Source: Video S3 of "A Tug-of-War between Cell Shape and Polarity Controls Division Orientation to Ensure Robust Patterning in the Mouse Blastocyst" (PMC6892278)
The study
The authors image early mouse embryos live, measure cell shape, volume, lineage and division, and change cell shape experimentally to ask how cell geometry and the apical domain relate to the orientation of cell division.

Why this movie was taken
A single blastomere was isolated from a 16-cell embryo, which relieves the shape asymmetry that outside cells have in the intact embryo, and was filmed alone through its 16–32 cell-stage division. Green is Pard6b-GFP (BAC transgene), used to mark the apical domain; red is mT, a membrane marker. Single merged panel. The printed clock runs from -150 to 0, with time 0 at cytokinesis; no unit is printed, but it is probably minutes, and 16 frames would then be about 10 min apart. Scale bar probably 10 µm, as given for the matching figure. The microscope and whether frames are single planes or projections are not clearly stated for this movie.

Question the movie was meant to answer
When a 16-cell-stage blastomere divides in isolation, how is the Pard6b-GFP signal distributed between its two daughter cells?

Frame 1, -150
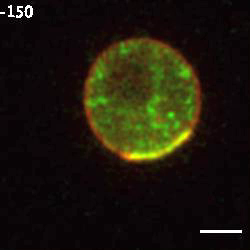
This blastomere came from a 16-cell mouse embryo and is already polarized, keeping its apical domain without any neighbours. Pard6b works with aPKC in the apical Par complex, and in this frame it forms one cortical cap over roughly a fifth of the outline, with fairly abrupt ends. The mT membrane marker runs around the whole cell but is about twice as strong at the cap, peaking at the cap's two ends. Extra membrane folded into microvilli probably explains this, as argued for apical domains of isolated 8-cell blastomeres (PMC5300053). A cap like this suggests an outer cell, since inner cells normally lack one.

In the embryo, outer cells are stretched and flattened by their contacts, and both cell shape and the apical domain could orient the spindle. Isolation removes most of the shape cue: the cell is nearly round, about 28 µm across if the bar is 10 µm. The test is whether the spindle aligns with the apical axis, leaving the cap in one daughter, or lies across it, splitting the cap. Inheriting apical domain normally favours trophectoderm fate; lacking it favours inner cell mass.

The cell appears to be in interphase: a large Pard6b-poor area away from the cap is probably the nucleus. The cytoplasmic puncta may be vesicles carrying Pard6b or autofluorescence.

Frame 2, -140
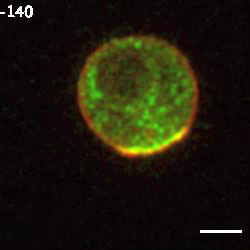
The blastomere holds its polarity steady while still in interphase. Pard6b stays in a single cap of about the same extent, with both ends still distinct, so the apical domain neither spreads nor breaks up over this interval. With no neighbours present, the cell must be maintaining that boundary itself, probably through continued aPKC–Par6 recruitment within the cap and exclusion outside it, though neither process is visible here.

The Pard6b-poor area is now a clearer round disc, roughly 12–13 µm across and bordered by brighter cytoplasm, which strengthens its reading as an intact nucleus. It still lies off-centre, away from the cap; a slight change in focal plane or cell rotation could explain the sharper outline. The cytoplasmic puncta have rearranged, as mobile vesicles might, but 10 clock units between frames is too coarse to track individual ones or show delivery to the cap. The cell remains nearly round, with no sign yet of a division axis.

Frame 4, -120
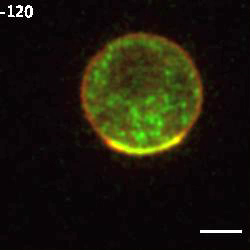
The blastomere is still in interphase and keeps its whole polarity axis while it turns slightly. The Pard6b cap shifts by about 12° and the Pard6b-poor nucleus by roughly 17–20° in the same rotational sense, the cap's shift falling between -130 and -120, so the nucleus still lies on the side opposite the cap. That fits rotation of the loose, unanchored cell better than the apical domain sliding through its cortex. The cap still covers little more than a fifth of the outline, with distinct ends. It now looks more even and somewhat brighter, which could mean more Pard6b at the cortex or simply that the plane cuts the cap better.

Many of the puncta now lie between nucleus and cap, where they have become denser since -140, with fewer on the basal side. In polarized blastomeres, endosomes are known to gather beneath the apical domain, so these may be such vesicles, although a basal nucleus would also crowd cytoplasm apically. The persisting nuclear area suggests the nuclear envelope has not yet broken down, so no spindle orientation can be read.

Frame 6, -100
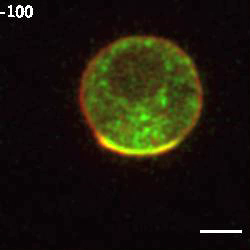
The blastomere stays in interphase with its apical-basal axis intact, while its cytoplasm remains organised along that axis. The Pard6b-poor nucleus again shows as a sharp disc, about 13 µm wide, away from the cap, so the nuclear envelope is probably still intact and no spindle can be read.

The group of puncta between nucleus and mid-cap, already present at -120, persists through -110 and -100 without becoming denser, while the flanks lose about a third of theirs. That contrast supports subapical vesicle clustering over simple crowding by the nucleus, because the flanks have room but now hold fewer bright puncta. Transport along microtubules toward the apical side is a plausible cause, but microtubules are unlabelled and a small change in plane could contribute.

The Pard6b cap still covers a little under a quarter of the outline. One end now tapers more gradually, but the cap as a whole has moved only about 7°, both ends together, which suits slow turning of the cell rather than spreading.

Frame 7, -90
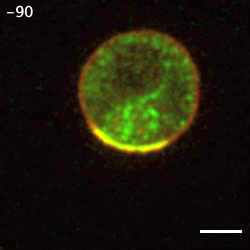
The blastomere remains polarized and apparently in interphase, while its subapical vesicle pool is rearranged without dispersing. The puncta that formed a loose central group between nucleus and cap now lie mostly in two short rows running roughly along the apical-basal axis, with another string along the cap-facing edge of the nucleus. Rows like these could be vesicles lined up on microtubules or packed around an unlabelled organelle, but they appear in only this one frame and a small change in plane could produce them. The pool staying on the apical side again supports organised clustering.

The Pard6b-poor nucleus keeps its place away from the cap. Its cap-facing border is still clear, though the opposite flank is blurrier; that is too little to call envelope breakdown. The cap covers a little over a fifth of the outline, and the end that tapered at -100 is shorter and sharper again, so that taper was not the start of spreading. The round cell still shows no division axis.

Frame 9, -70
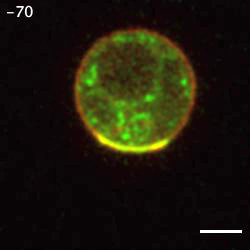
The blastomere is still polarized and apparently in interphase, with its apical cap stable while the vesicle pool beneath it keeps reorganising. The two rows seen at -90 had gone by -80, when much of the Pard6b signal formed a band along the cap-facing edge of the nucleus. By -70 that band has broken into separate spots, with short curved strings nearer the cap, so the rows were no lasting structure. Faint mT signal recurs among these puncta, which suggests internal membranes, perhaps endosomes or Golgi, and makes vesicles likelier than autofluorescence. A few bright clusters also sit in the flanks beside the nucleus, so apical clustering is a bias rather than exclusive.

The Pard6b-poor nucleus remains bordered and basal, about 14 µm wide; its slightly larger appearance could be growth before mitosis or a change of plane. The cap still covers about a fifth of the outline, and the round cell shows no division axis.

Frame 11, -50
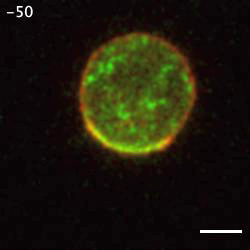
The blastomere is probably entering mitosis, with nuclear envelope breakdown between -60 and -50. At -60 the Pard6b-poor nucleus was still bordered, though narrower. By -50 Pard6b signal has filled much of it, leaving only a vague darker area, as expected if cytoplasm is mixing into the former nuclear space. A plane grazing past the nucleus could look similar, but breakdown about 50 clock units before cytokinesis is plausible if the units are minutes.

The apical domain changes too. The Pard6b cap becomes uneven at -60 and by -50 is dimmer, with its ends reaching over a little more than a quarter of the outline, mostly through advance of one end. That could be Pard6b loosening from the cortex and spreading as mitosis begins, although a tilted cell would also alter the cap. One cap still persists.

The puncta beneath the cap have thinned to a few clusters, while others remain in the flanks, so apical clustering is weakening. The slight loss of roundness is too small to indicate a spindle axis.

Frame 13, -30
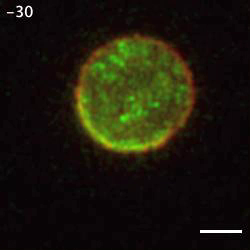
The blastomere now looks committed to mitosis, and its apical domain is loosening without being lost. No bordered nuclear disc returns at -40 or -30, only a vague Pard6b-poor centre, so envelope breakdown is now likelier than a plane grazing the nucleus.

The Pard6b cap stays continuous but becomes softer-edged, and by -30 covers roughly a third of the outline. One end has advanced about 25–30° along the cortex while the other barely moved. Simple in-plane rotation would shift both ends, so this favours Pard6b spreading, perhaps as mitotic kinases weaken its cortical anchoring, although a tilt of the cell remains possible. The apical membrane changes with it: mT at the cap falls from nearly twice the level elsewhere at -50 to about one and a half times at -30, as if microvillar folds were flattening as the cell rounds.

Internal membranes also lose their apical order. The patchy mT beneath the cap, seen up to -70, has become smooth by -40, perhaps because Golgi or endosomes disperse in mitosis. Puncta form one compact group between cell centre and cap at -40, then loosen into a string by -30, when they are no denser beneath the cap than in the flanks. The nearly circular cell shows no spindle axis.

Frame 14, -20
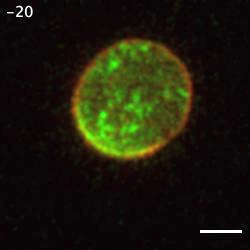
The blastomere is taking on a division axis, and it lies close to its present apical-basal axis. It has lengthened slightly, to roughly 29.5 by 27 µm, flattening along two opposite sides, with the Pard6b cap around one end of the long axis, about 15° off the cap's midpoint. The cap itself has shifted by some 25° since -60, so this axis lies nearly 40° from the interphase one; the cell may have turned or tilted, or Pard6b may have moved toward the coming pole. Spindle elongation in anaphase, with the cortex stiffening at the equator, could lengthen the cell. The spindle is unlabelled and no furrow is visible, so its orientation is inferred from shape. If the axis holds, the cleavage plane would pass beside the cap and leave most of it in one daughter.

The cap is still one domain, but its spreading has reversed: it has drawn in at both ends, from about a third to a little over a quarter of the outline. Pard6b is brighter again and strongest toward the elongating pole, and the opposite end of the cap is relatively richer in mT. A change of plane could contribute.

Puncta now lie more than twice as densely beneath the cap as at -30, with fewer in the flanks, so vesicles may be gathering again at the apical pole.

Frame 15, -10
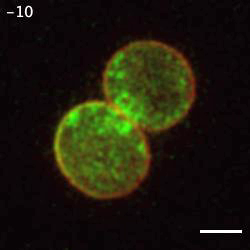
The blastomere has divided along the axis suggested at -20, close to its apical-basal axis, and cortical Pard6b is now strongly biased to one daughter. Between -20 and -10 the furrow ingressed almost completely, so two rounded daughters meet across a short mT-marked interface; abscission cannot be judged.

The daughter formed at the capped end, slightly the larger in this view, carries Pard6b along one side up toward the cleft, while the other's outline is mostly mT. The inherited domain is dimmer and no longer centred on the pole. Further loosening of Pard6b, cortical flow toward the furrow, or rotation of the daughter could explain this; one view cannot separate them.

The puncta have gathered beside the interface in both daughters, leaving the far poles sparse, so the apical-directed movement suggested at -20 did not continue. Spindle midzone microtubules probably concentrate these vesicles, as known in other dividing cells. Both daughters inherit puncta, so the asymmetry is mainly cortical.

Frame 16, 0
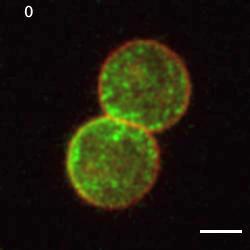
The division has produced one daughter with an apical domain and one with little or none, and this asymmetry persists as the daughters leave cytokinesis. Cortical Pard6b still lines one side of the capped-end daughter from the cleft to its far flank, at roughly twice the level around its sister's free outline, which remains mostly mT. The pair has turned about 13° together, but the domain keeps its place relative to the cleft, so continued flow of Pard6b along the cortex is not evident here.

The puncta gathered beside the interface at -10 have partly dispersed, many now lying near the cortex of both daughters, as would be expected if midzone microtubules are coming apart. Each daughter now also holds one diffuse internal mT patch away from the interface, absent at -10. This is probably Golgi or endosomal membrane regathering at mitotic exit, though neither is labelled. Neither daughter shows a clearly bordered nucleus yet. Their diameters are now similar, about 22 µm, so the earlier size difference was probably a plane effect.

Without neighbours or marked elongation beforehand, this cell divided within about 30° of its interphase cap axis and closer to the cap's mitotic position. In isolated 8-cell blastomeres, 80% of spindles lie within 45° of the apical axis (PMC5300053). This cell is consistent with the apical domain guiding the spindle; one cell cannot prove that, and fate was not followed.

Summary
This isolated 16-cell-stage blastomere kept apical-basal polarity without neighbours. From -150 to about -70, Pard6b held a single cortical cap over roughly a fifth of the outline, where mT was also about twice its level elsewhere, with the probable nucleus on the opposite side. The axis survived a slow turning of the cell, about 25° in all by -90. Puncta, probably vesicles, gathered between nucleus and cap by -120.

The nuclear envelope probably broke down between -60 and -50, when Pard6b signal filled the nuclear area. The cap then dimmed, softened and broadened to about a third of the outline by -30, mostly at one end, and its mT enrichment fell to about one and a half times. It remained one domain, so mitosis appears to have loosened polarity without erasing it.

At -20 the cap had narrowed to a little over a quarter of the outline and the cell elongated slightly, about 15° from the cap's midpoint; by -10 it had cleaved. At 0, two daughters of similar size differed in cortical Pard6b. This fits the apical domain, rather than a marked pre-existing cell shape, guiding division orientation, but the division axis was about 30° from the interphase cap axis, the spindle was unlabelled and neither cue was tested here.

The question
Cortical Pard6b is distributed asymmetrically. The capped-end daughter inherits most or all of the visible domain, with cortical signal along one flank roughly twice that of its sister's free outline, which is mainly mT. Frames -10 and 0 show this directly; -20 shows the parent cap around one end of the emerging division axis.

The movie answers clearly for this cell in this view, with limits. The inherited domain is dim, cytoplasmic Pard6b and puncta enter both daughters, and bright puncta near the interface make its cortex hard to score. A small apical patch outside the view cannot be excluded. One cell does not give the frequency of asymmetric division, and daughter fate was not followed.

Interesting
1. The cap weakens and widens around mitotic entry (-60 to -30), losing mT enrichment as well as Pard6b, then narrows at -20. Mitotic kinases may loosen Par-complex anchoring while apical membrane folds flatten. Confidence is moderate, because cell tilt could contribute and the interphase cap is near the display's brightness limit. Volumetric imaging with a chromatin marker, plus acute inhibition of Aurora A or Plk1, would test this; measuring total cortical Pard6b would separate loss from spreading.

2. The cap's centre shifts about 25° between -60 and -20, and the inherited domain then lies along one side of its daughter, reaching the cleft, instead of centring on the far pole (-10, 0). Cortical flow, cell rotation or an oblique division could cause this, and it might bias how the daughter repolarizes. The position is fairly clear, the cause uncertain. Cortical landmarks tracked in 3D at shorter intervals, with and without myosin inhibition, would distinguish these.

3. Puncta cluster beneath the cap in interphase, lose that bias by -30, return beneath it at -20, then lie beside the daughter interface at -10, partly dispersing by 0. Internal mT patches beneath the cap fade by -40, and one appears in each daughter at 0. They may be endosomes or Golgi redirected by microtubules. Confidence is moderate for the clustering, low for identity. Rab11, Golgi and microtubule markers, with brief nocodazole treatment in interphase, would test this.

